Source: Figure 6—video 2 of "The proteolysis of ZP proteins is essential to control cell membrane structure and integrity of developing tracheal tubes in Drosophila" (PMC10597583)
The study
The authors use mutants, tagged proteins and live imaging in Drosophila embryos to ask how two zona pellucida (ZP) domain proteins, Piopio (Pio) and Dumpy (Dpy), and the membrane-anchored serine protease Notopleural (Np) act at the apical membrane and apical extracellular matrix of growing tracheal tubes.

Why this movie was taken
It follows both ZP proteins live in the tracheal dorsal trunk of an Np mutant embryo; a separate movie shows wild type. Confocal time-lapse of endogenously tagged Dpy::eYFP (magenta) and mCherry::Pio (green). Four panels appear to show the same field: upper left, both colours over a grey transmitted-light image; upper right, both colours; lower left, Dpy alone; lower right, Pio alone. One image every 10 min; the printed clock runs from 0 to 230 min. The caption's period is stage 16 to mid stage 17, but it gives this for wild type; the exact stage at 0 min and the scale are not given.

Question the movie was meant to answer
Where are Pio and Dpy in and around the tracheal tube without Np, and does the location or amount of either signal change over time?

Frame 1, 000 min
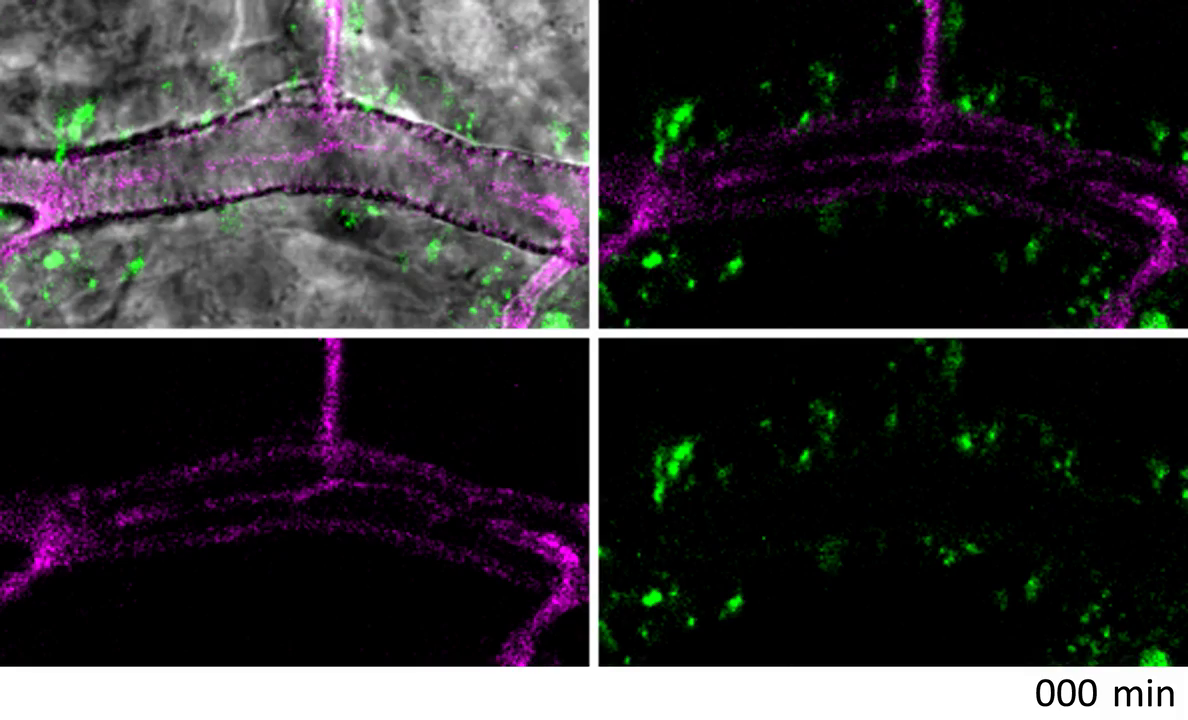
The dorsal trunk is the main airway of the embryonic tracheal system, a single-layered epithelial tube whose apical side faces the lumen. While the tube grows, its cells secrete chitin and proteins, including Pio and the giant filament protein Dpy, into an apical matrix. This matrix links to the membrane and helps shape the tube, and it must later be remodelled and cleared before gas filling. Earlier work showed that Np can cleave the ZP domain of Pio, which could release matrix from the membrane under the strain of tube elongation. This embryo lacks Np, so the movie tests whether the two proteins can still relocate or be cleared.

At the start, Dpy is already secreted. It lines both apical walls and forms thin strands along the lumen, joining stronger signal in three narrower side branches: one near the middle of the segment and one at each end. Pio is nearly undetectable in the lumen and sits mainly in puncta outside it. Some are probably secretory or endocytic vesicles in tracheal cells, but without a cell outline others could belong to neighbouring tissue. The wall carries coarse bumps, roughly a fifth of a tube width apart. These are probably ridges of forming cuticle, but they do not show normal patterning: Np mutants make fewer, thicker and partly fused chitin ridges and lack proper taenidial folds [PMC6331135]. The lumen's transmitted-light contrast resembles the surrounding tissue, suggesting it is still liquid-filled.

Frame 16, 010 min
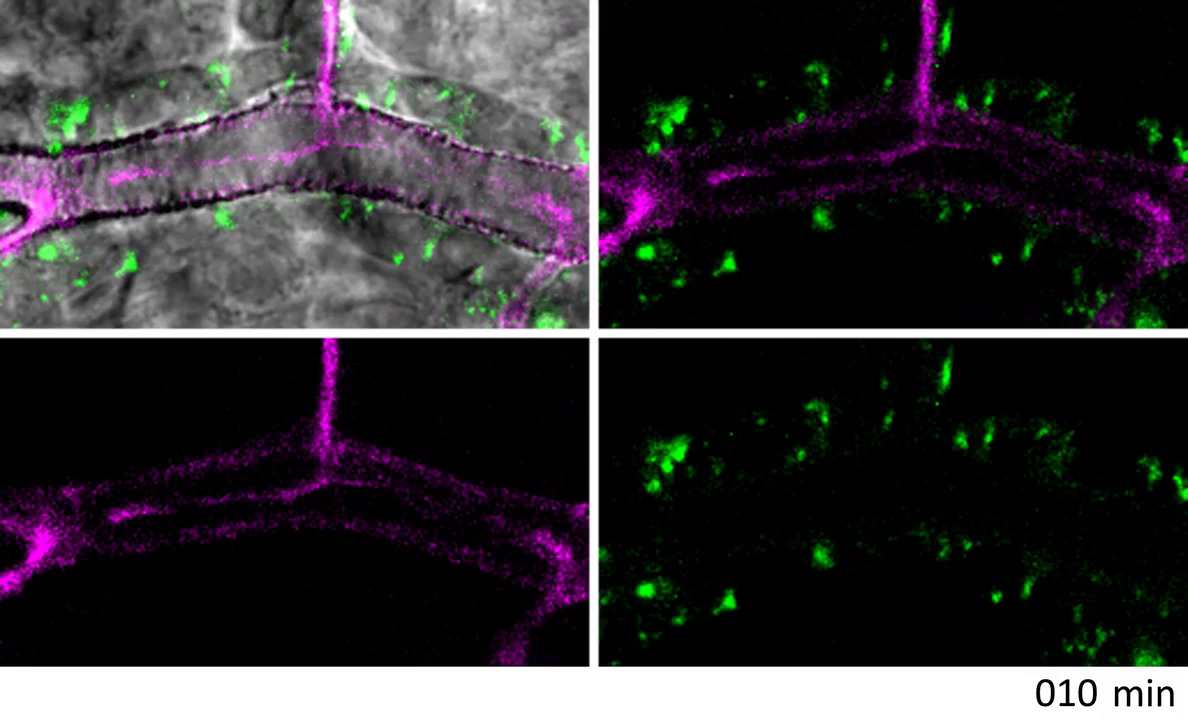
The tracheal matrix keeps its main arrangement over these ten minutes: Dpy still lines both apical walls, and its strand still runs through the lumen to the base of the middle side branch. That persistence suggests the strand belongs to a cohesive luminal matrix rather than freely diffusing protein, although two images cannot show whether molecules exchange within it. Dpy drops by nearly half in the side branch at the far end of the segment, and the thin strand leading there is harder to follow. The transmitted-light view of that branch changes too, so a small focal shift is as likely as loss of protein. At the other end, a hazy stretch of luminal Dpy sharpens into a short, thick piece.

Pio remains outside the lumen, with no detectable build-up there. The clearest change is beside the middle side branch, where a faint haze is replaced by a bright, elongated Pio body lying parallel to the branch; it may sit in a branch cell and have come into focus. Several larger Pio clusters hold their positions while smaller puncta change shape or place. This would fit ongoing vesicle traffic around more stable stores, but ten-minute sampling is too coarse to follow single vesicles or tell secretion from uptake. Tube width and the wall ridges are essentially unchanged.

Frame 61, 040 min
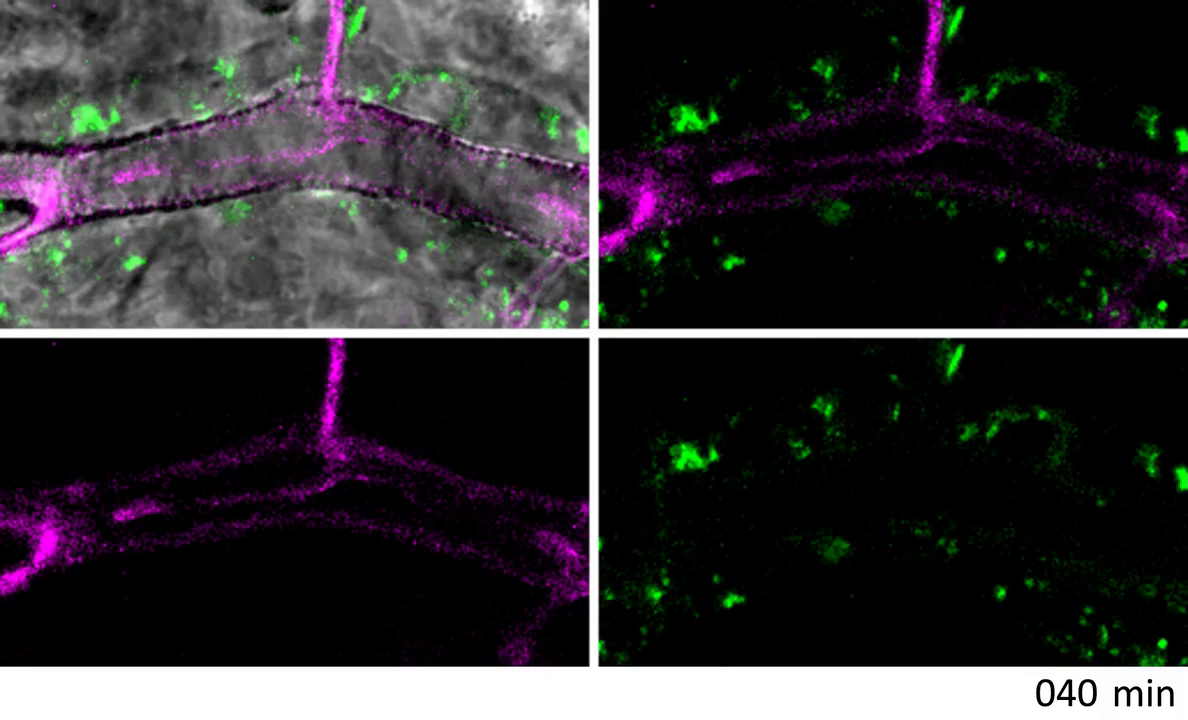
Dpy stays anchored in the tracheal matrix over this half hour: both apical walls keep their lining at unchanged strength, and the luminal strand keeps its shape and its link to the side-branch base even as the branch tilts slightly. A strand that follows the tissue in this way supports the cohesive matrix proposed earlier. Dpy does fade toward the far end of the segment, by about a third in the lumen there and more in the side branch, and the strand no longer reaches that end. The steady walls argue against bleaching; a slow tilt of the far end out of the plane is likelier than clearance, but local loss is not excluded.

Pio is still nearly absent from the lumen. The exception is a small streak just inside one wall at 30 min, a compact speck by 40 min, which could equally lie in a cell above or below the tube. Outside, Pio is rearranged locally: puncta beside the dorsal trunk become visible as an arc around a pale, rounded area, while a cluster across the tube becomes fainter and more diffuse. The arc probably marks vesicles around a nucleus or near a cell border, though this cannot be settled without a cell marker. The wall ridges look less crisp at 40 min, more likely from a focal shift than from cuticle loss, and the same shift could dim individual Pio clusters.

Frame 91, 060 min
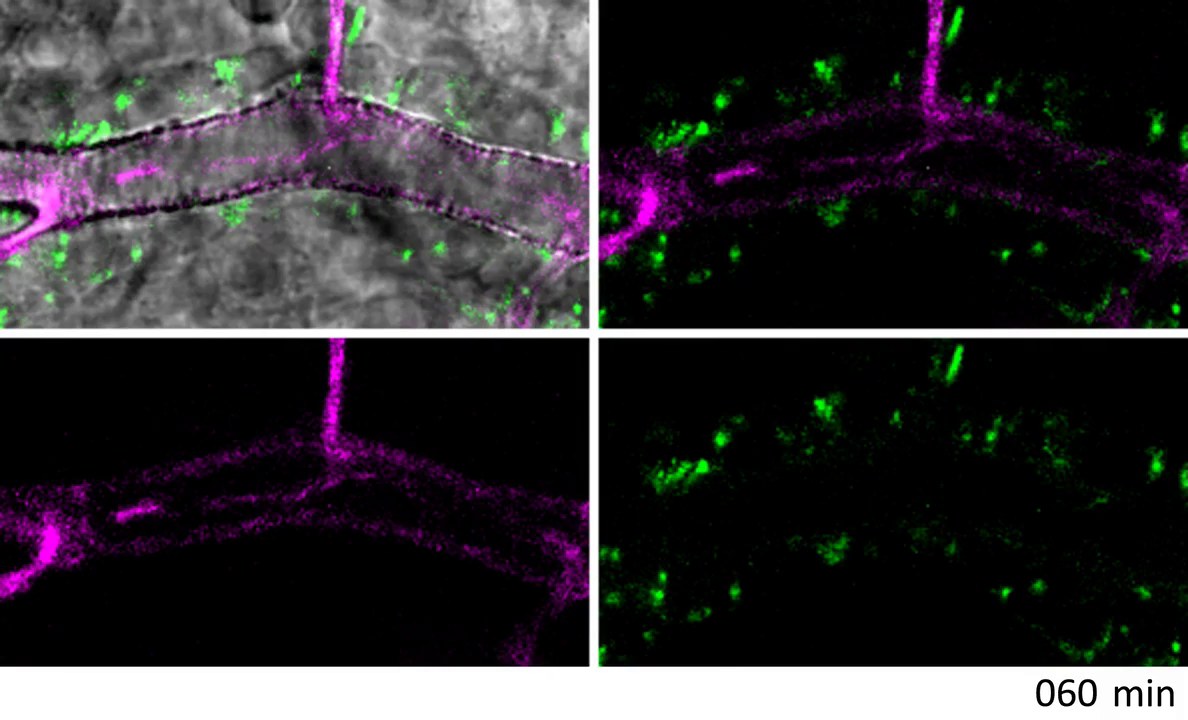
Pio remains in transit or storage outside the lumen, and its compartments keep rearranging while the main Dpy strand and wall lining hold still. The large Pio cluster near one end of the segment spreads from a compact clump into a row of short streaks lying closer to the tube wall. Meanwhile the arc breaks up into separate puncta, although a hazy column of Pio still borders one side of the pale, rounded area. A nucleus or cell edge with mobile vesicles around it would fit. The streaks could be vesicles or secretory compartments strung out within a cell. Movement of the cell or compartment between scans could also contribute, and approaching the wall does not show that Pio is being secreted.

The Pio speck just inside one wall persists, compact at 50 min and drawn into a short streak by 60 min. It overlies the lumen but could lie in a cell above or below the tube, and there is no luminal build-up around it. Dpy keeps its wall lining and strand; its slow fading at the far end continues slightly, which a tilted plane could explain. The Pio cluster that blurred at 40 min is distinct again, and the wall ridges are crisper, which favours the earlier focal explanation for those changes over real loss.

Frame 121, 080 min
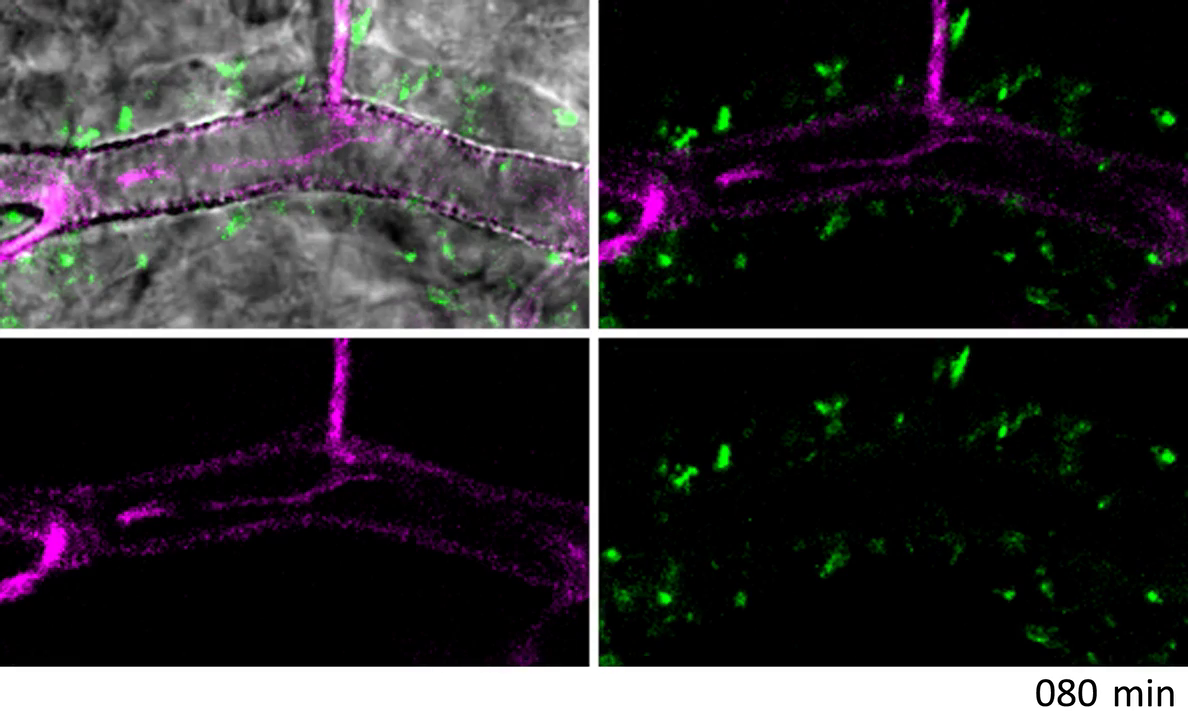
Without Np, Pio still does not build up in the tracheal lumen, and the Dpy matrix stays in place while Pio compartments outside it regroup. The row of Pio streaks near one end of the segment shrinks to a compact clump beside a second one, so that row was passing. Beside the middle side branch, puncta form a slanting row, and faint Pio patches become easier to see just outside the opposite wall. Those patches could be secretory or endocytic compartments in the tracheal epithelium, but the surrounding tissue shifts too, so a change in focal plane may contribute.

The Pio speck overlying the lumen persists and becomes brighter and more compact near the same wall. Its persistence argues against noise and free diffusion, but it could be bound to matrix or lie in a cell above or below the tube.

Dpy still lines the walls. Its luminal strand stands out more clearly, partly because the diffuse Dpy beside it has fallen by about half while the walls stay constant. Diffuse protein may be condensing or leaving the plane; breakdown of the strand would be expected to do the opposite and raise the haze. Tube width is stable, and the lumen shows no sign of gas filling.

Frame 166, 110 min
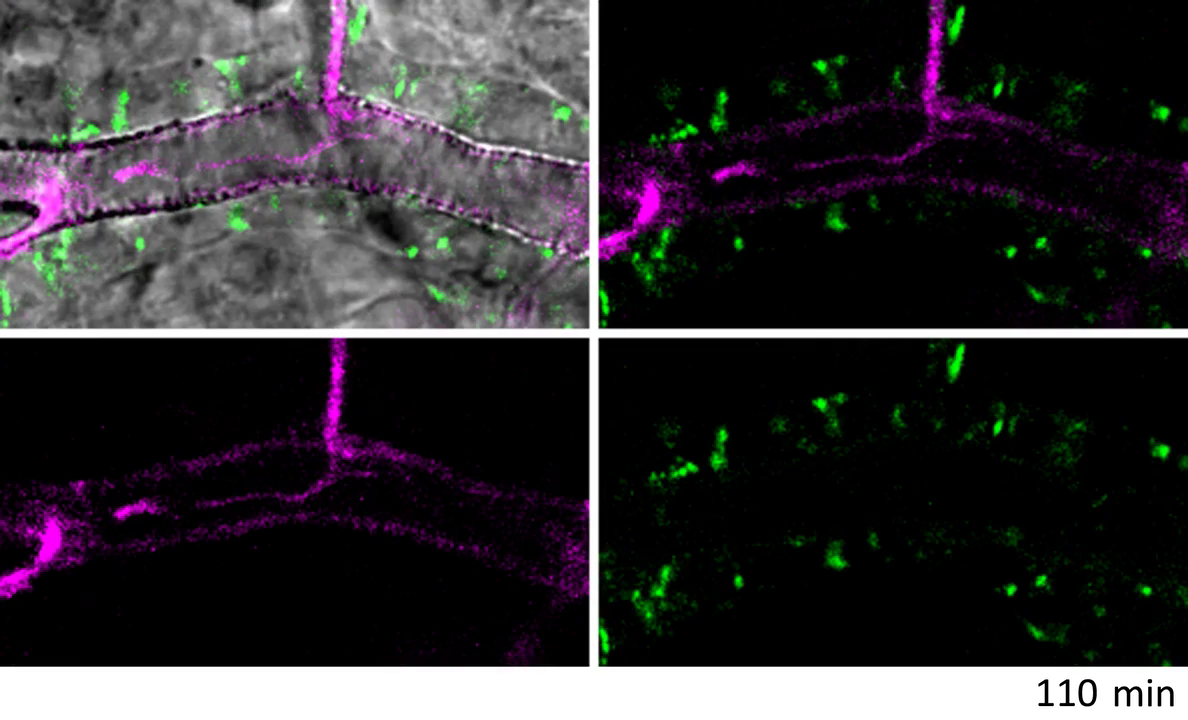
Without Np, Pio still does not fill the tracheal lumen, and its most persistent speck there weakens without spreading. The speck is still bright near the wall at 90 min but is only a faint, short streak at the same place at 100 and 110 min, while the Dpy matrix around it holds its place. A body that keeps its position while fading fits a compartment above or below the lumen partly leaving the focal plane, or Pio attached to matrix; uptake or dispersal also remains possible.

Outside the lumen, Pio compartments keep regrouping. A clump near one end of the segment stretches back into a row along the wall by 100 min, and the slanting row beside the side branch shrinks to a few puncta. Such reversals suggest membrane traffic or cell movement rather than steady delivery into the tube.

Dpy still lines both walls. Its strand bends more sharply toward the side-branch base without breaking, as a flexible, cohesive matrix would. Tube width is steady and no gas has appeared.

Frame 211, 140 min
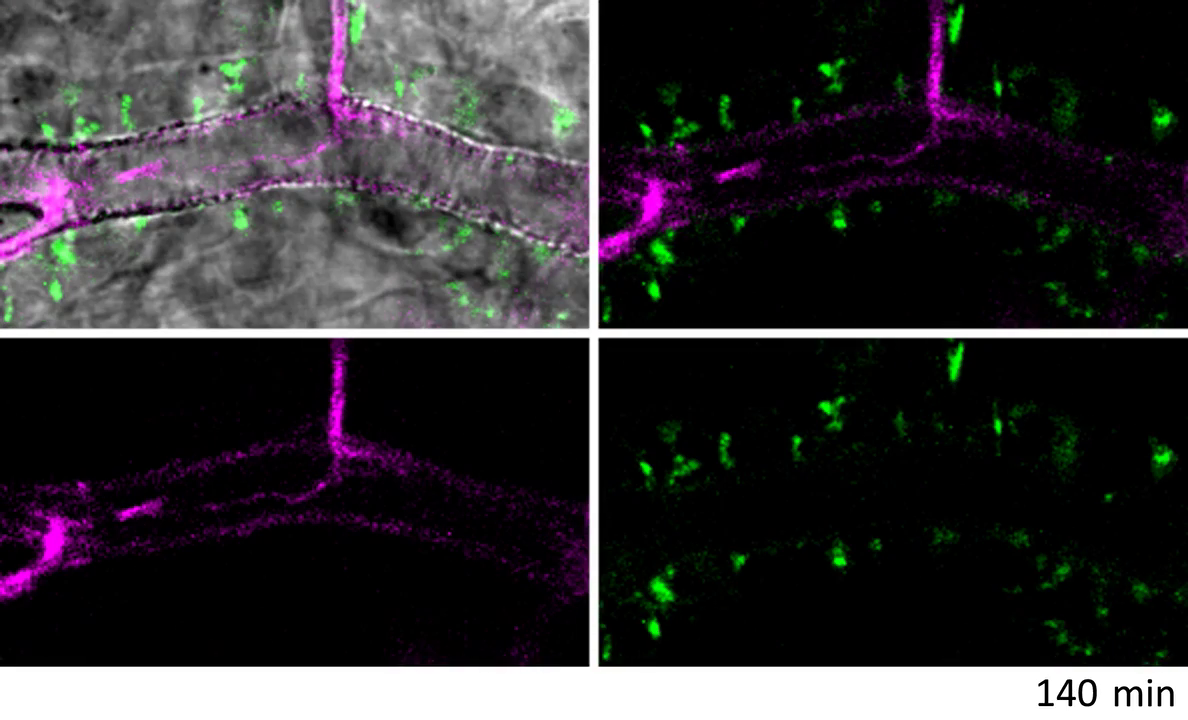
Without Np, Pio is still held outside the tracheal lumen, while its compartments are redistributed along both sides of the tube. Near one end of the segment, the row of Pio along the wall separates into distinct puncta by 140 min, and across the tube scattered Pio gathers into two compact clumps. Toward the other end, compact puncta give way to dimmer, dispersed patches, so there is no common direction, as expected of local vesicle traffic or cell movement. Faint Pio patches just outside the wall opposite the side branch persist. They could be compartments in the tracheal epithelium, but their position does not show secretion. The Pio speck inside the wall falls below detection at 130 min, then a bright one returns beside the wall at the same stretch of tube at 140 min. That is easier to explain by one body moving in and out of the plane than by separate arrivals, though two bodies are possible.

Dpy still lines both walls and fills the side branch. Its luminal strand is fainter and patchier at 140 min, by about a fifth, and a short spur near the branch base is no longer visible. Because the strand keeps its course and the walls keep their strength, a slight tilt out of focus is likelier than clearance. The lumen remains without gas.

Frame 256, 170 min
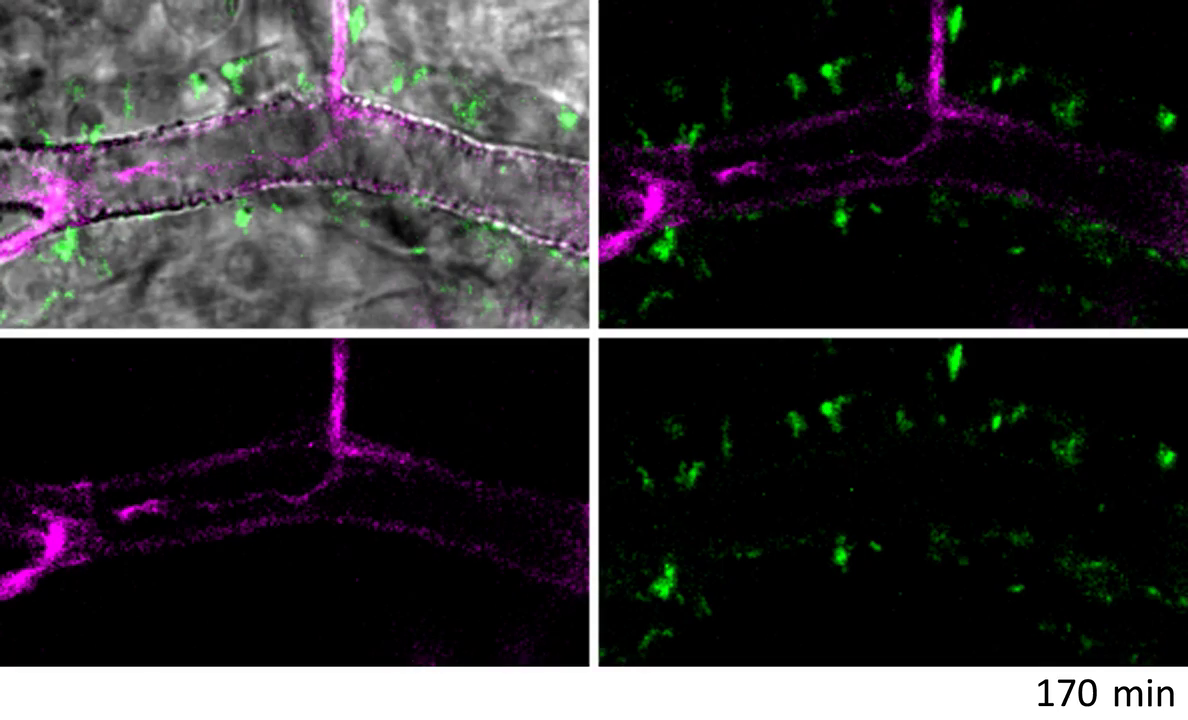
Without Np, Pio still gathers beside the tracheal lumen rather than filling it. Outside the wall opposite the side branch, toward the far end of the segment, scattered Pio puncta are replaced by 150 min with a diffuse band and short streaks hugging the wall. By 170 min the band has thinned into a hazy patch. This could be many small vesicles dispersing within tracheal epithelial cells, with some near the apical membrane, but tissue moving through the focal plane could look the same. A faint Pio row also borders the wall nearer the other end, too close to background to show membrane retention.

The speck by the wall is not still: at 150 min a streak lies deeper over the lumen, and by 160 min a compact speck is back near the wall, dimming by 170 min. Whether this is one body, and whether it is luminal, remains open.

The Dpy strand keeps its path to the branch base and sags into a sharper bend, but it stays as faint as at 140 min and more of it is broken into patches. The wall lining has not weakened, so bleaching does not explain this; slow thinning of the strand and a lasting tilt both remain possible. A short, thick Dpy piece near the segment end kinks without dispersing, consistent with flexible matrix. The tube keeps its width and has no gas.

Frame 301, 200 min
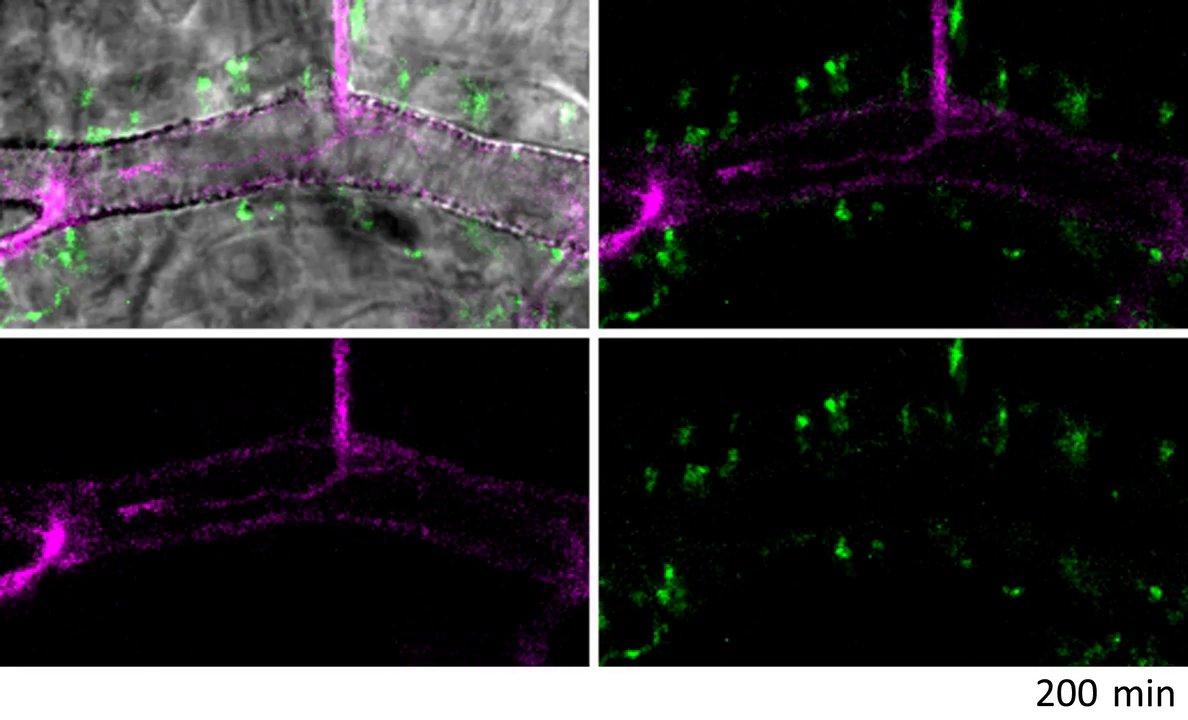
Without Np, the Dpy matrix stays intact and flexible in the tracheal lumen, while Pio remains almost entirely outside it. The sharp bend in the luminal strand relaxes from 180 min, and by 200 min the strand runs in a shallow curve to the side-branch base without breaking. Recoil of an elastic matrix or small movements of the tube and branch could do this. At 200 min the Dpy at the branch base reaches farther into the lumen and forks along the wall, and Dpy in the lumen beyond the branch doubles within ten minutes. Dpy also strengthens again in the far-end side branch that was bright at the start, just as that branch becomes clearer in transmitted light. A changed focal plane explains these together better than new secretion, and it means part of the earlier fading there was focal too.

The Pio speck overlying the lumen drifts to the wall on the side-branch side, again without spreading. The hazy Pio beyond the opposite wall fades further, while puncta at both ends of the segment regroup, consistent with local traffic or tissue movement. Tube width near the branch and the wall ridges persist, with no gas filling.

